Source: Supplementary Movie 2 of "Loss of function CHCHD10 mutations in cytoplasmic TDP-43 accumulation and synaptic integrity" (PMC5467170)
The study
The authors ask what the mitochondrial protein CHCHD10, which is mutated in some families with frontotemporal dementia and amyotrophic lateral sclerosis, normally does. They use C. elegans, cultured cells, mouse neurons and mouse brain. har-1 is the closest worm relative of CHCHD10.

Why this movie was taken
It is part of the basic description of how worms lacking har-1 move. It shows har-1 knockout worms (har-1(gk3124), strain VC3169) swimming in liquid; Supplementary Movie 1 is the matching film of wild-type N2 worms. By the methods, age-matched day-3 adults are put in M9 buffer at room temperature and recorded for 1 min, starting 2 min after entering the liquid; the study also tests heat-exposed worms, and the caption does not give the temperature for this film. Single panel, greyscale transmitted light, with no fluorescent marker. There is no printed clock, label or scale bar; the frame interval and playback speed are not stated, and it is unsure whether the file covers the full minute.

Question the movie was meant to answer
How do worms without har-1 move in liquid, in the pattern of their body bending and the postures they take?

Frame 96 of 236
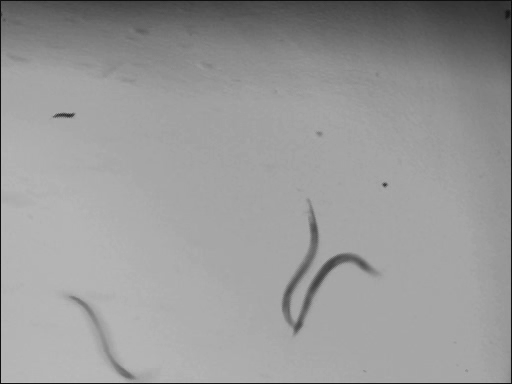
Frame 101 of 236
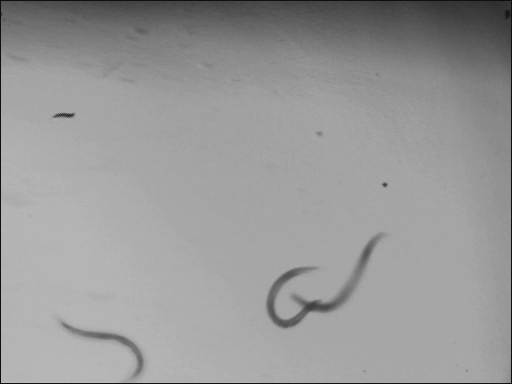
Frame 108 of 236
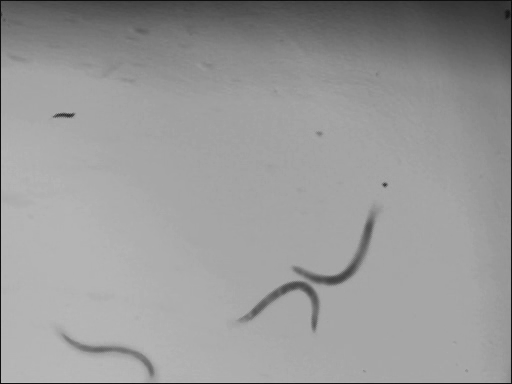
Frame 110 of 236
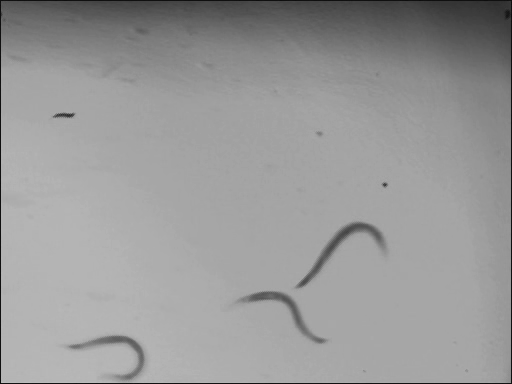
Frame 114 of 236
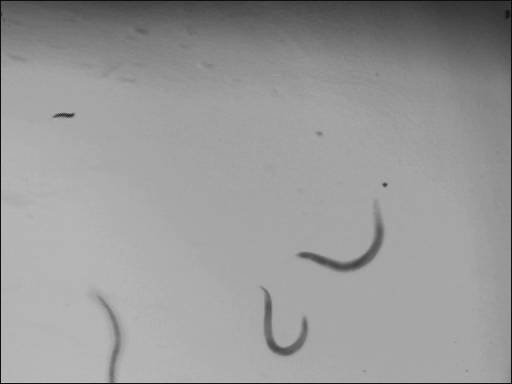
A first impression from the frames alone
Swim strokes look asymmetric: broad bends toward the coiling side, hooks near the head toward the other. In the sampled frames, bends to one side often sit near the probable head and leave the rear half almost straight (95, 96, 110, 148, 155, 162, 236). Bends to the other side more often involve most of the body in a smooth U or C (108, 114, 130, 175, 222). The broad side is also the side on which this worm coils at 189-209. Wild-type swim strokes are known to be roughly symmetrical alternations. Inference: the bend may spread to the posterior more readily on one side, because of unequal motor drive or relaxation, and a coil may be the extreme of that same bias. Some frames do not fit neatly (160 is a sharp midbody L), and different phases of a travelling wave can also give these shapes.

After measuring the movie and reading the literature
Swim strokes are unequal at times, not steadily
In this worm lacking har-1, bends toward the coiling side travelled further back in one of three stretches measured and not in the other two, and much of the hook-versus-broad contrast comes from catching one travelling wave at different moments.

A swimming worm throws bends from head to tail, alternating sides. The first reader saw hooks near the head on one side and broad bends on the other, and proposed that bends spread tailward more easily on the side to which the worm coils.

What speaks against it comes first. In the named worm the proposed difference is not steady. Comparing how much curvature survives toward the tail on each side, the coil side is worse at frames 2-38 (index -0.38), better at 110-141 (+0.65) and slightly worse at 142-174 (-0.21): 1 of 3 stretches fits. Yet the worm coils to the same image side both times. Pooled over 110-181, the bootstrap interval includes zero. Nor are coil-side bends broader there: at matched phase they cover 0.75 of the body against 0.77, and bends over more than 70% of the body make up 21/37 against 18/28 frames. The frames between the sampled ones show hooks turning into arches on both sides, so a large part of the contrast is different phases of one wave.

What speaks for it: at 110-141, when many of the striking frames occur, the difference exceeds any wild-type window (maximum 0.45 in 32 overlapping windows). The other two mutant worms also lean to their coil side, the left worm in all trims (+0.49 to +0.82) and the middle worm early (+0.78 to +1.29, only 2-3 half-cycles per side). This contradicts a simple statement that the gait is as symmetric as wild type, and keeps a coil-linked bias possible in 2 of 3 animals. These stretches are short, lie next to coils, and come from one film.

Wild type has smaller but measurable side differences. No coil was seen in the 16 wild-type frames viewed, so the coil link has no control. Untested: cause, dorsal or ventral side, har-1 dependence, and rolling between stretches. Identity through contacts at 50-109 was followed by eye. Uneven frame timing limits precision.

The source paper reports curling and thrash rate, not stroke symmetry. Swim asymmetry, attenuation and curling are established measures. Dorsal-weighted GABA neuron loss in this allele makes imbalance plausible, but it is not demonstrated here. Verdict: partly confirmed, unsteady in the named worm, a small lead.

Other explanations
1. Coil-linked motor bias, with the coil as its extreme (about 25%). For: 2 of 3 mutant worms (left, middle) spread coil-side bends further, and so did the target worm at 110-141. Against: target worm opposite at 2-38 and 142-174, each before a coil to that same image side.
2. Residual mechanics of entering or leaving a coil, or contact, distorts nearby strokes (about 25%, compatible with the main view). For: the left-worm stretch follows a coil, the middle-worm stretch precedes one, 110-141 follows contact. Against: left-worm index persists at 58-92 (+0.49), up to some 50 frames after its coil.
3. The worm rolled between stretches, swapping dorsal and ventral in the image (about 15%). Rolling swimmers are known. It could make the stroke bias anatomically constant, but the two coils would then be on opposite anatomical sides. No vulva is resolvable.
4. Identity swap during contact at 50-109 (about 5-10%). Would remove the early/late comparison, but not the change from +0.65 to -0.21 after 110.
5. Uneven frame timing at a period near 8 frames biases peaks; it cannot be corrected fully without the original recording.

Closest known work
PMC4102393 (CeleST; passages opened), the nearest: defines swim Asymmetry (bending more to one side), Attenuation from head to tail, and Curling; Asymmetry and Curling rise with age in wild type. Same: side preference in swimming is a known, measured property. Left as new: attenuation compared between the two sides and against coil side, in har-1 worms.
PMC12123440 (passages opened): same allele gk3124 loses GABA motor neurons, especially in the dorsal cord, and is aldicarb-sensitive. A possible cause, with no stroke-symmetry result in the passages read.
PMC12593005 (passages opened): about 30% of wild-type swimmers mix in head-confined left-right bends and flip over; relevant to rolling.
PMC7986531 and PMC8560089: search openings only.

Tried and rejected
First segmentation merged worms with the border; redone. My first reading, that the remaining asymmetry is fully ordinary and wild-type-like, was withdrawn after the windowed test. Mean curvature in the late stretch (110-182) of the target worm shows no clear bias (-0.14 to 0.11). The wild-type time correction used the wrong residue and was ignored. The non-mirror share of the gait (target 0.11-0.13, wild type 0.11-0.17, other mutants 0.28-0.30) does not separate spread from other asymmetry. The middle worm's second coil has the opposite sign by the stored head, but wave direction and body taper disagree about its head, so it is not counted.

